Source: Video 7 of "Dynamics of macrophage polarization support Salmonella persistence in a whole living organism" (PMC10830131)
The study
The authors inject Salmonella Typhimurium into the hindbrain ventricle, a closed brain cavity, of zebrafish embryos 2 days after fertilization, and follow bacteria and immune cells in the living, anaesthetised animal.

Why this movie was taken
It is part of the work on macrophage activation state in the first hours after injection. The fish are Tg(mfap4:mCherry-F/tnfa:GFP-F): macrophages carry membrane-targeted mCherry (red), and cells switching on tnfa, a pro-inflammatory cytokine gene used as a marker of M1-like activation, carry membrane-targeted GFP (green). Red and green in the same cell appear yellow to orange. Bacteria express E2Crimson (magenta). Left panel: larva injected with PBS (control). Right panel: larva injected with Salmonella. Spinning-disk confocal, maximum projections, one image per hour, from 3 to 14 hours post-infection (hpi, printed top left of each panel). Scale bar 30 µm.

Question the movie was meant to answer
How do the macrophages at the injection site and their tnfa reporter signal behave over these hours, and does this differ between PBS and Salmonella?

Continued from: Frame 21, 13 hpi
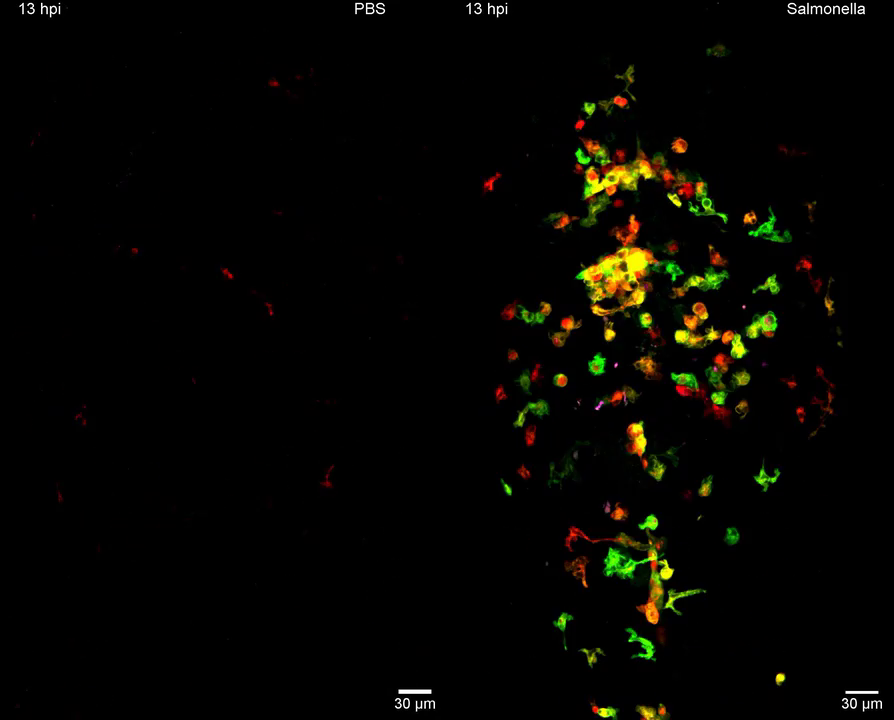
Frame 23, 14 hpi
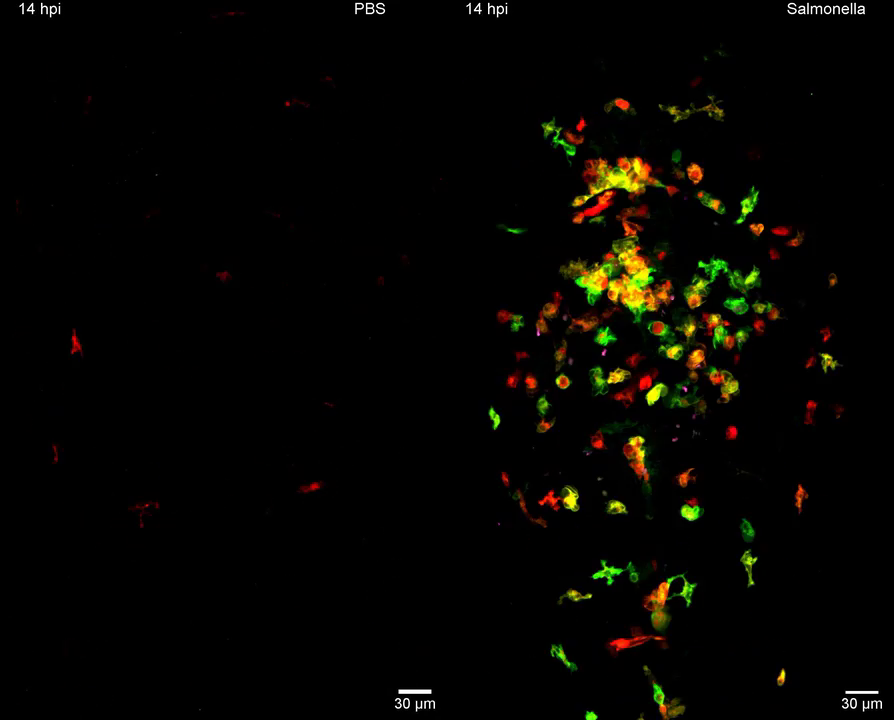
The infected animal's macrophages remain gathered and M1-like at the last time point, but their contacts keep turning over. The compact core of 13 hpi has opened into an irregular, ruffled group in which individual cells carrying both reporters can be made out, so its tightening was also temporary. The band ahead of it has drawn into a dense cluster, and its flank chain has broken into separate cells, which weakens the idea of stable contacts along the cavity wall. Further back, the midline column has shortened; the stretched cells that reached it at 13 hpi have been replaced by a branched tnfa-positive cell beside it and a stretched, mainly mfap4-positive cell across its rear end.

Small E2Crimson spots persist between and beside macrophages, but their detectable area is only about a fifth of that at 7 hpi, so bacteria have declined without being fully cleared. Mainly mfap4-positive cells have become somewhat more prominent than at 13 hpi, suggesting continued recruitment, unequal stimulation or waning reporter; bleaching could add to the last.

PBS macrophages move and branch but are fewer than at 3 hpi, without evident tnfa signal. Across these hours, sustained accumulation and tnfa induction therefore accompany Salmonella, not injection alone.

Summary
Macrophages that sense Salmonella products activate NF-κB and other pathways, inducing cytokine genes such as tnfa. By 3 hpi the infected larva's macrophages already crowded the hindbrain ventricle, so the initial recruitment went unseen. Their total area then changed little, while the share carrying tnfa reporter rose from about 15% at 3 hpi to 50% at 4 and 75% at 6, then stayed near 70–80%. Activation thus followed recruitment. By 5–6 hpi many positive cells had formed one large midline aggregate. From 7 to 9 hpi this narrowed and rounded, while a second midline cluster arose ahead of it from 8–9 hpi. The core broadened at 11 hpi, opened at 12, tightened at 13 and loosened again at 14, as the second cluster became dense. Visible bacteria rose about tenfold between 5 and 7 hpi, then fell to about a fifth of that peak by 14 hpi without complete clearance. Mainly mfap4-positive cells became scarcest around 9–10 hpi and more prominent again by 14. PBS macrophages moved and changed shape, stayed sparse without evident tnfa signal, and fell from roughly 17 detectable cells to about 7.

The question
The movie answers this clearly for the two larvae shown, but only partly in general. Salmonella is accompanied by dense, sustained macrophage accumulation and an early rise in tnfa reporter that remains widespread but uneven; PBS is not. The 3 hpi frame shows the difference in numbers, 3–6 hpi the tnfa rise, and 9, 11 and 14 hpi its persistence and the shifting clusters. A separate tnfa reporter movie of the study likewise shows a rise until about 7–8 hpi that PBS lacks. In another infected larva of the study, however, mfap4 signal fell about fourfold from 3 to 14 hpi, so lasting crowding and a midline core may not be general. The start of recruitment, cell origins and individual activation histories remain unresolved. GFP persistence could hide tnfa shut-off, bleaching could mimic it, and one reporter does not define a full M1-like state. In earlier work, tnfa-positive macrophages expressed M1 markers, and activation lasted longer after E. coli than after wounding (PMC4521581). Replicate larvae and cell counts are needed.

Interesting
1. Some infected-side cells have rounded mfap4-reporter interiors inside tnfa-reporter-rich outlines, recognizable by about 9 hpi and clear from 11 to 14 hpi. This could be engulfment of other macrophages, mCherry collecting in lysosomes where GFP is quenched but mCherry is not (PMC6961211), or overlap in projection. Confidence is low as to cause. Test with single z-planes, faster imaging, and lysosome and cell-death markers.

2. Bacterial signal peaks at 7 hpi, after the tnfa reporter has become widespread, then declines. Growth followed by killing is one explanation; clump break-up, bacteria moving through the imaged depth or loss of fluorescence are others. A rounded, tnfa-dominant cell with diffuse bacterial signal inside appears near the same flank at every hour from 8 to 14 hpi, possibly one cell digesting bacteria. The decline is fairly certain, the cause and cell identity are not. Test with bacterial counts, a viability reporter, a second macrophage marker and a neutrophil reporter.

3. The midline core persists while its shape and surrounding groups change, and no bacterial mass consistently marks it. It may be a chemokine-rich niche, a site of dead infected cells or an anatomical trap. Confidence is high for persistence in this larva, low for cause. Test with minute-scale tracking, chemokine-receptor blockade, death markers and injection of heat-killed bacteria.

